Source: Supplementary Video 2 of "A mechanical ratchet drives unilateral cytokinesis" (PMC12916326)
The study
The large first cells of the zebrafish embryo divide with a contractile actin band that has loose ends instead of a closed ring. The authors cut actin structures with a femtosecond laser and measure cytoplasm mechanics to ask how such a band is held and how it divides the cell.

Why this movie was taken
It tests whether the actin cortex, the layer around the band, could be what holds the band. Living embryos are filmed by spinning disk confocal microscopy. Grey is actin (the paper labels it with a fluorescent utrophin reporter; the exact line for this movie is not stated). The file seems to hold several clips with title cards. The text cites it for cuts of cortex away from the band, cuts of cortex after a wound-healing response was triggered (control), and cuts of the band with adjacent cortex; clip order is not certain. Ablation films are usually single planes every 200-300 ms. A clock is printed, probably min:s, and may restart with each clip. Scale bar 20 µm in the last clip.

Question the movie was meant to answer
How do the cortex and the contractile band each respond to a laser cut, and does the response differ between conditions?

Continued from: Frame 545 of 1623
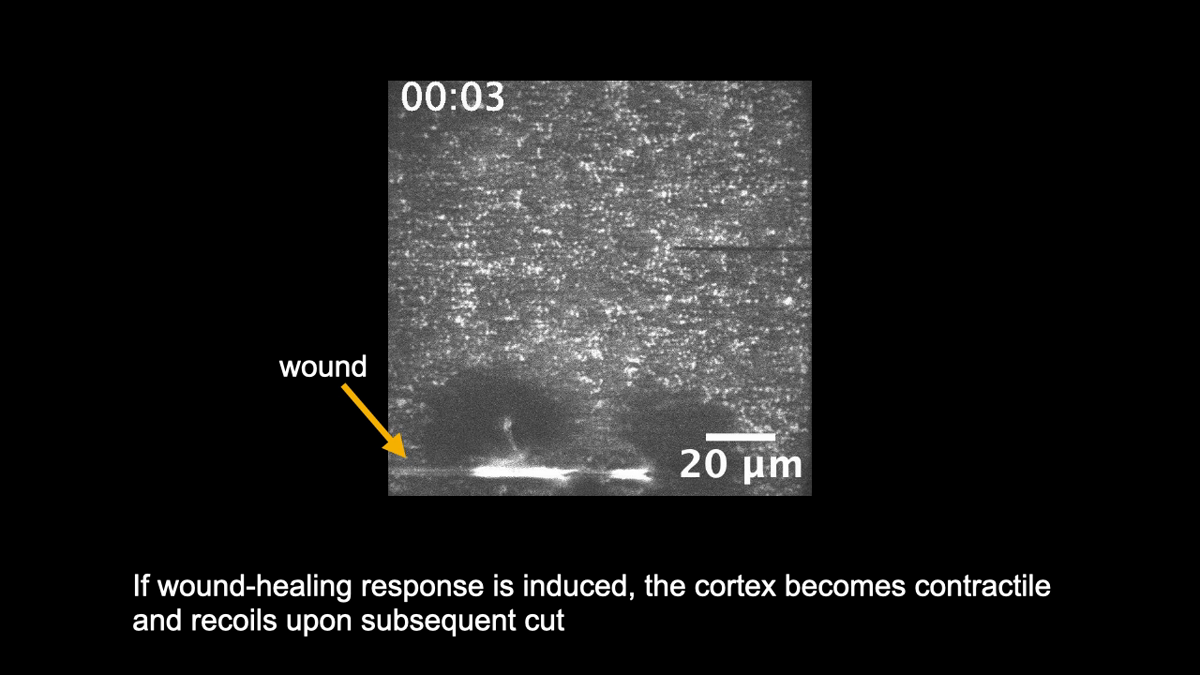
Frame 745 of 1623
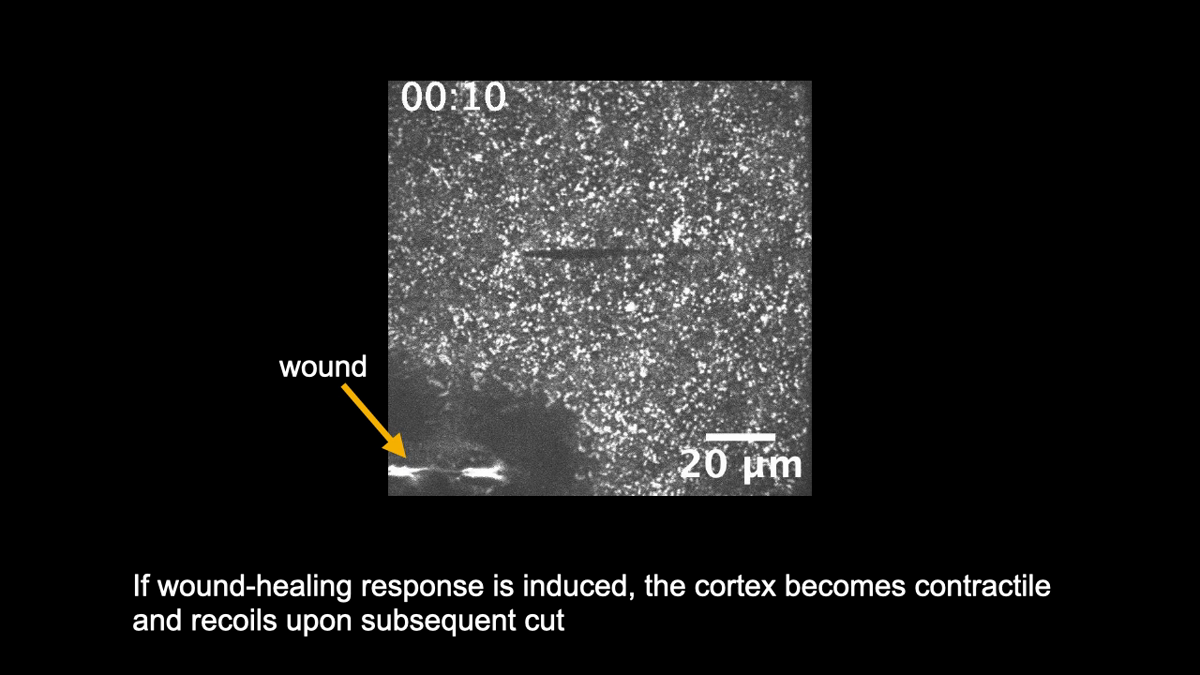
The wounded cortex opens at the second cut, so it carries tension that the first patch lacked. From 00:03 to 00:10 actin clusters flanking the line separate by about 1.4 µm, and the gap widens from about 1-1.7 µm to 2-3 µm, forming a tapered slit. Both sides travel toward the wound, but unequally: the wound-facing side moves about 2.3 µm and the far side only 0.9 µm. The far side keeps roughly its speed from before the cut while the wound-facing side about doubles its own, as expected if the laser severed a sheet that was being pulled toward the wound and had been holding its inner part back.

The opening starts at about 0.3 µm/s and slows to about half that, suggesting tension released against drag or crosslinking. It is uneven too: the slit starts about 55 µm long, but its end farther from the wound refills with utrophin-labelled actin, as in the first clip. The wound margin itself advances more than 2 µm, so the hole is shrinking while still lacking a continuous actin ring. Cortex on all sides converges on it, fastest nearby, which rules out simple drift of the sample.

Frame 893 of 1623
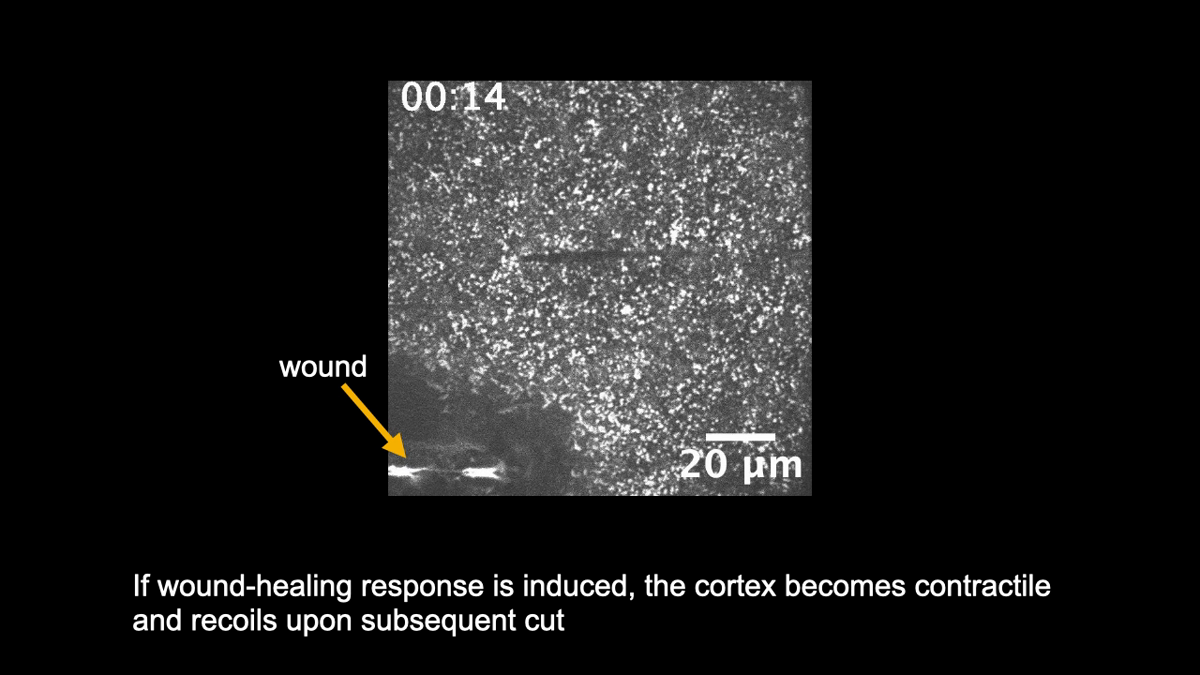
The wounded cortex keeps flowing toward the wound while its second cut fills with actin, so contractile pull and repair act together. From 00:10 to 00:14 clusters on the wound-facing side move about 1.4 µm and those just across the cut about 0.9 µm, both toward the wound. The two sides now travel at more similar speeds, and the slit opens by only a further 0.3 µm or so. Most of the released tension therefore seems spent, while the steady flow of roughly 0.2-0.3 µm/s, probably driven by actomyosin, continues. Clusters come in from different directions toward the wound, which whole-sample drift could not produce.

The slit shortens from about 35-40 to 30 µm, mainly at the end farther from the wound, and becomes fainter, without its edges being drawn together. Local actin assembly or reporter rebinding therefore probably fills it. It is still visible about 11 s after cutting, longer than the first clip's mark. The wound margin advances by a further 1-2 µm and a faint arc of utrophin signal sharpens inside the hole, possibly early repair actin, but the wound stays open with no continuous actin ring.

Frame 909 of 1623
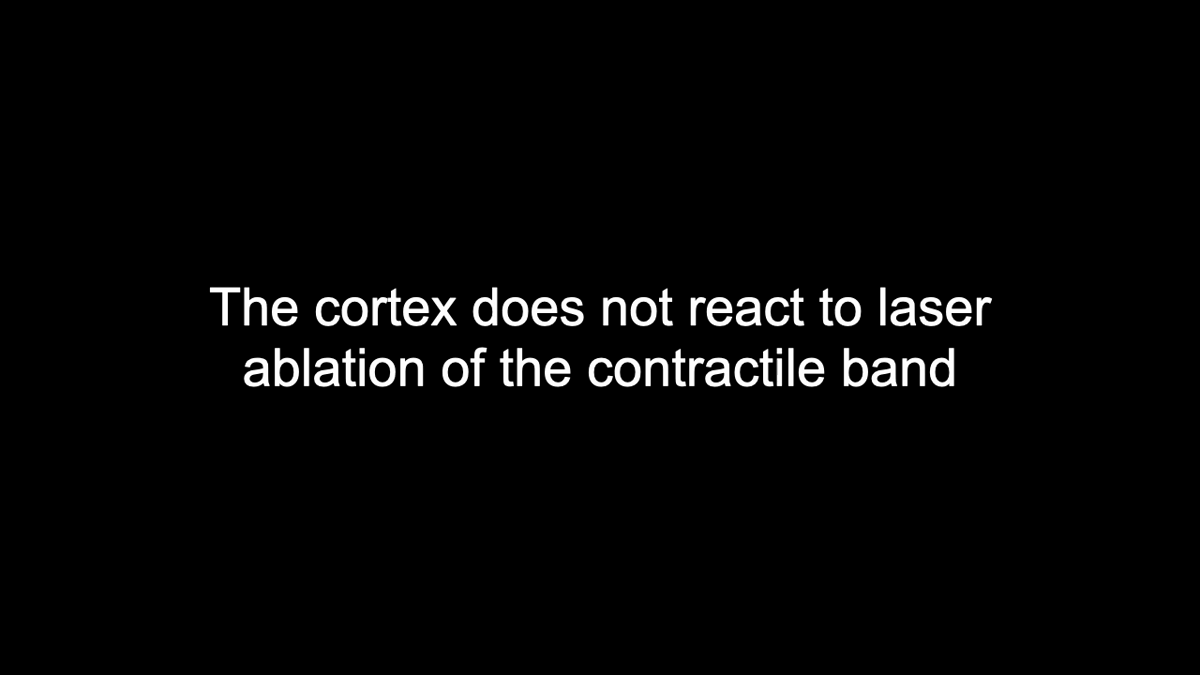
The wounded cortex still hasn't fully repaired its second cut when its clip ends at about 00:15. The slit stays faint and narrow, with no further opening, and the wound has no continuous actin ring. This control therefore shows only a small, slow opening, but that is enough to suggest that this method can reveal tension in the cortex.

The test now turns to the contractile band, though neither it nor a cut is in view yet. If the surrounding cortex holds the band's pull, severing the band should shift that load, and nearby actin clusters should move with the recoiling band ends or relax away from them. If the band springs apart while the cortex stays still, the band is probably held elsewhere, perhaps by the cytoplasm beneath it. The card announces no cortical reaction, but that stillness will be informative only if the band itself visibly recoils.

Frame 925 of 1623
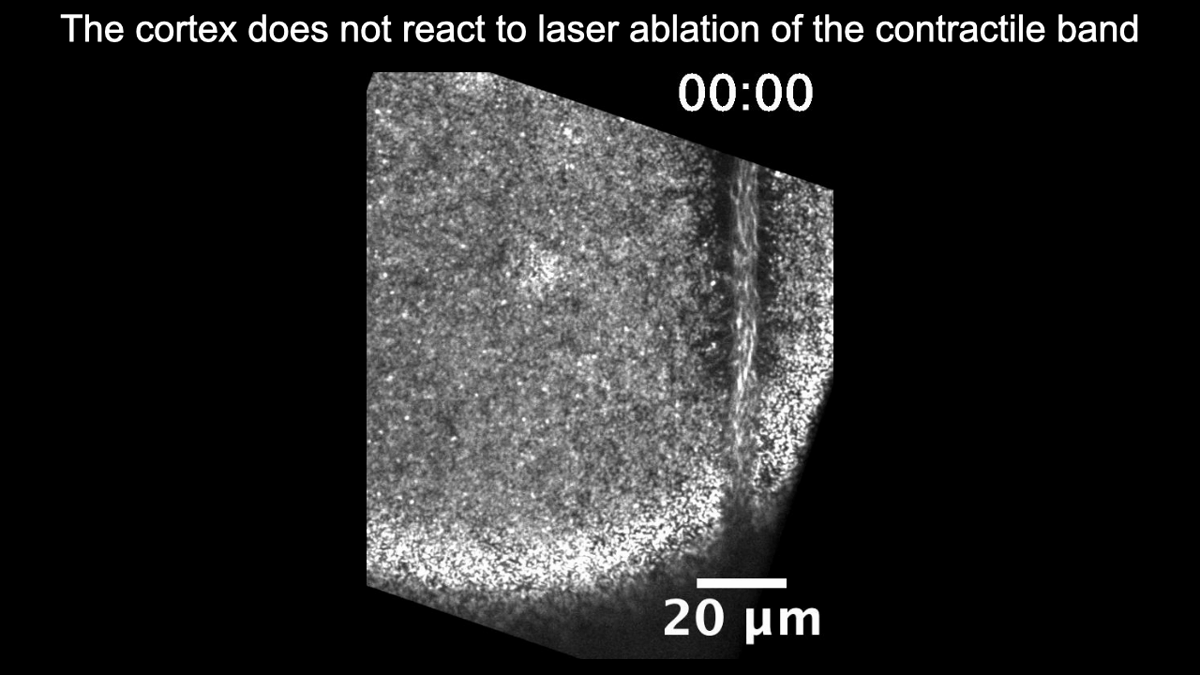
The contractile band comes into view still intact, and its organisation contrasts sharply with the cortex beside it. Utrophin-labelled actin in the band forms bundles lined up along its length, as expected where myosin pulls along one axis, in a strip about 5 µm wide and at least 70 µm long. The neighbouring cortex keeps the fine, randomly oriented speckle of the first clip, so no long-range alignment suggests that it is being pulled by the band.

Dim zones several micrometres wide flank much of the band, crossed by a few faint strands. The cortex may be thinned there, or the membrane may be dipping into the early furrow below the focal plane. Either way, lateral links between band and cortex look sparse in this plane.

Near the cell's edge the band frays and fades, probably its loose end or a descent out of focus, beside a rim of dense actin that could serve as an anchor. The clock reads 00:00 and no cut is visible.

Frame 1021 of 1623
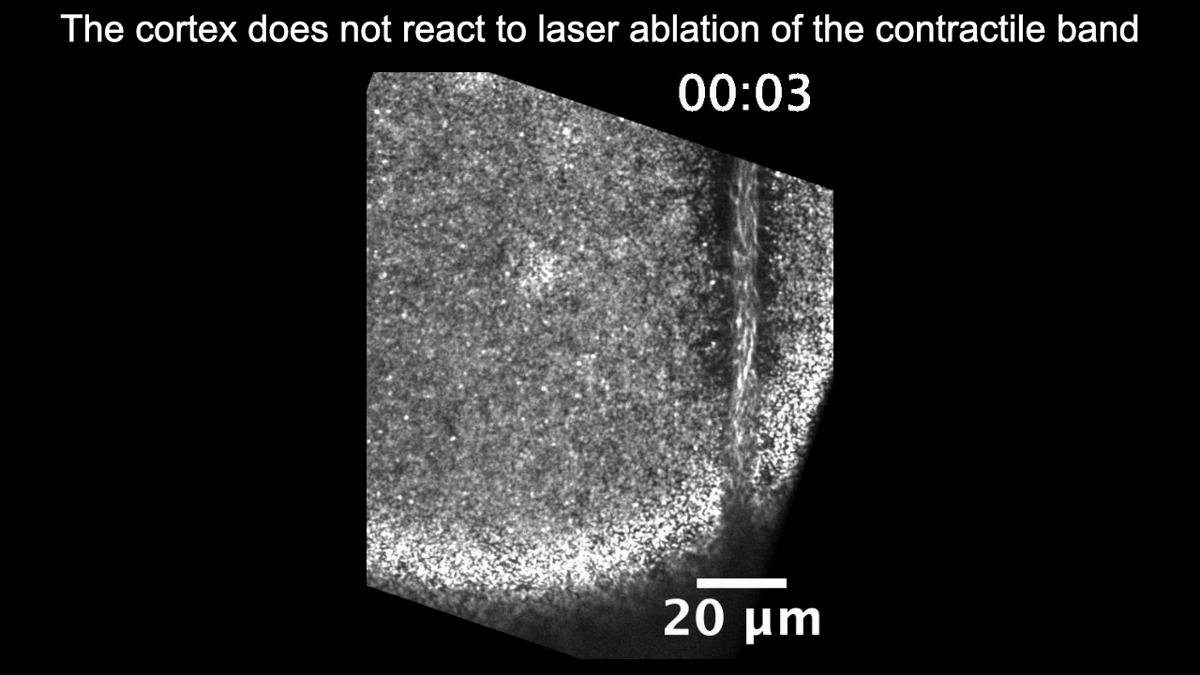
The band and its neighbouring cortex did not clearly change from 00:00 to 00:03, and the band is still uncut. Its lengthwise actin bundles keep their pattern, its frayed end stays beside the dense actin at the cell's edge, and utrophin-labelled clusters in the cortex hold their places to within about half a micrometre, even next to the dim flanking zones. No cortical flow toward the band is detectable over these 3 seconds, although slow flow could be missed.

A stationary band can still be under strong tension. If myosin is pulling along the bundles, something must be balancing that pull or slowing the shortening so much that it doesn't show in a few seconds: the cortex, the cytoplasm beneath, or attachments at the band's ends. This resting state cannot tell them apart. It does give a steady baseline, so a rapid retraction of cut ends, or a shift of cortical clusters with them, should stand out.

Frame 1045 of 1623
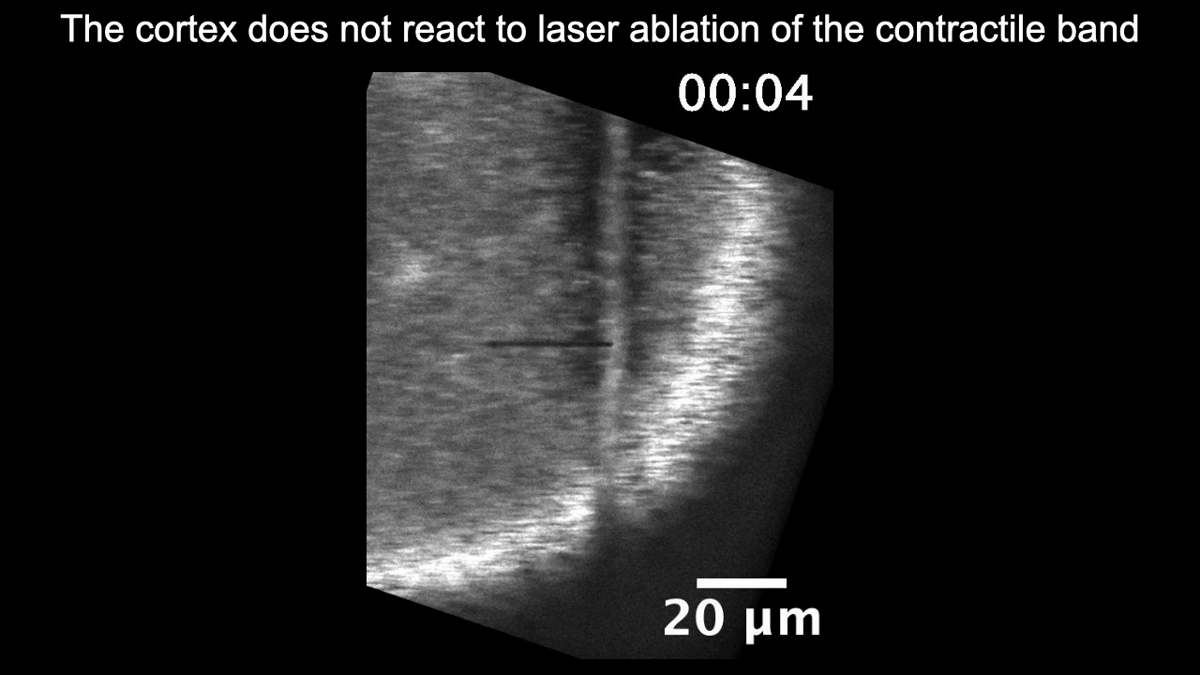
The cut has started in the cortex and is just reaching the contractile band, so the band's own response can't be judged yet. Between 00:03 and 00:04 the sample is moved about 30 µm past a fixed laser spot, scoring a dark line about 28 µm long at right angles to the band, with its tip now within the band's width. The band's far side still looks continuous, though motion blur hides individual bundles.

This line would release cortical tension running parallel to the band. It stays 1-1.5 µm wide, and its oldest part is no wider than its newest, so no fast cortical recoil shows in under a second.

The newly exposed cell edge has dense actin on both sides of the band but a dark notch where the band meets it. That weakens my suggestion that this rim anchors the band; it may partly be cortex curving steeply through focus, although attachments outside this plane remain possible.

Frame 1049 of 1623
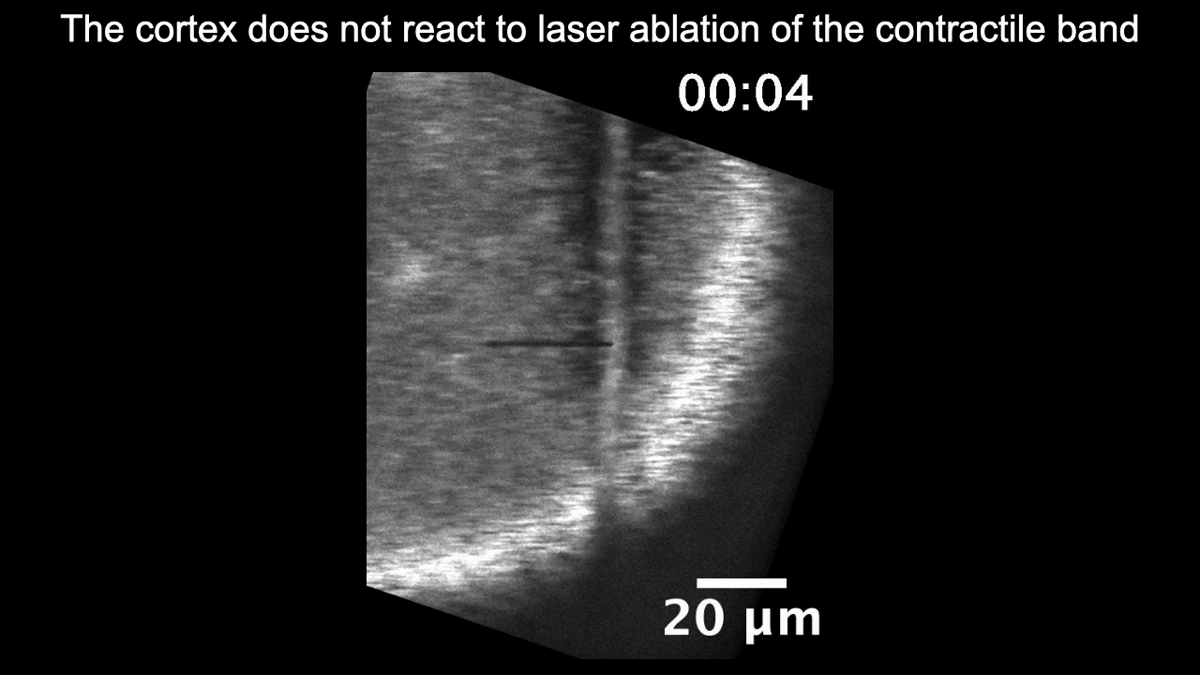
The cortex and contractile band show no response here because almost no time has passed: the clock still reads 00:04 and the same moment of the cut is still on view. The cut mark ends within the band's width, is no longer or wider than before, and the band's far side still looks continuous. The band has therefore not yet been shown to be severed, and the lack of recoil says nothing about its tension. The uncut bundles could still carry its load.

For the same reason, the cortical edges staying together along the mark adds nothing to the earlier evidence for low tension. A real release of band tension should open a gap across the bundles and carry the two ends apart along the band's length.

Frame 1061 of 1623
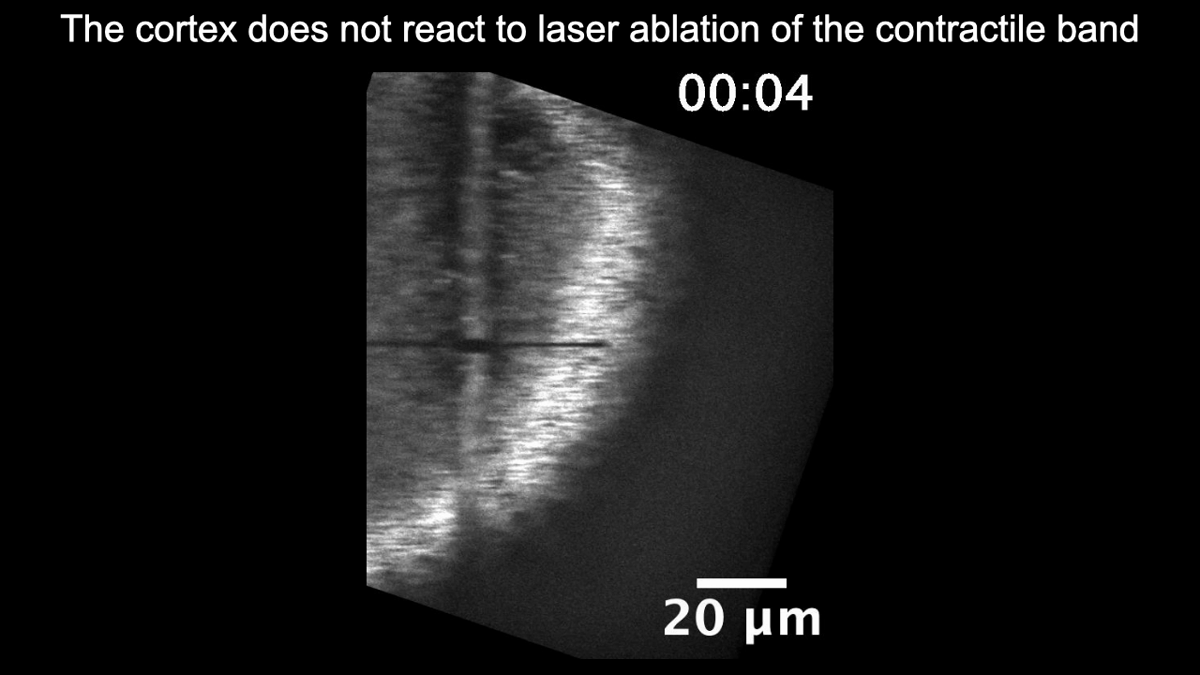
The contractile band is now severed and begins to recoil while the cut made through cortex in the same pass stays narrow, so the two actin networks appear to carry very different tension. As the sample slides about 30 µm past the laser, the cut crosses the band and continues into the dense actin near the cell's edge. Within the band, the gap opens almost at once to about 2-2.5 µm, then to roughly 3 µm, still within 00:04. The line through cortex farther to either side remains 1-1.5 µm wide.

Motion blur runs along the cut, so it can't explain widening along the band. Release of myosin-driven tension is more likely, though greater laser damage to dense bundles could contribute to the initial gap.

The blur hides individual clusters in the cortex right beside the band, so whether they stay still or are dragged along with the band's ends can't yet be judged. That matters: a band sliding freely past its cortex would leave those clusters behind, while a band linked to it would carry them.

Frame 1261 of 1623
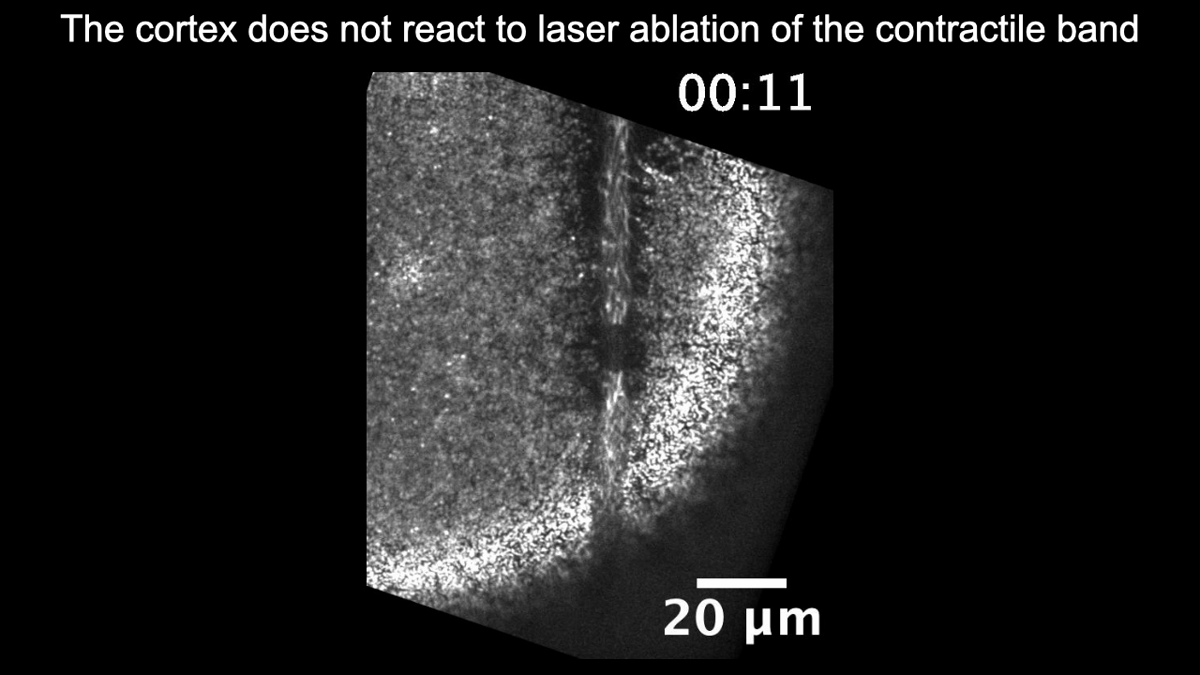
The contractile band was under tension: its severed ends spring apart, quickly and then more slowly, and drag the neighbouring cortex with them. The gap reaches about 6 µm by the end of 00:05 and 8 µm by the end of 00:06, then creeps to roughly 11 µm by 00:11, so laser damage alone can't explain it. This slowing fits a taut actomyosin cable relaxing against viscoelastic resistance.

Both pieces retract less with distance: along the longer piece, actin moves about 2.7 µm near the cut but only about 1.3 µm some 30 µm away, and the outer piece is compressed toward the cell edge. Resistance is therefore spread along the band. Utrophin-labelled clusters beside it follow the nearer end, by roughly 1.5-2 µm within 7 µm of its midline, about 1 µm at 10 µm, and close to nothing beyond 20 µm. So the band and adjacent cortex are mechanically coupled, directly or through the cytoplasm beneath, despite the sparse links. Farther out the cortical cut fades without widening, so that cortex holds little tension of its own. A cortex that is dragged could share the band's load locally; this movie can't separate it from cytoplasmic support.

A faint utrophin signal starts to appear in the gap from about 00:08.

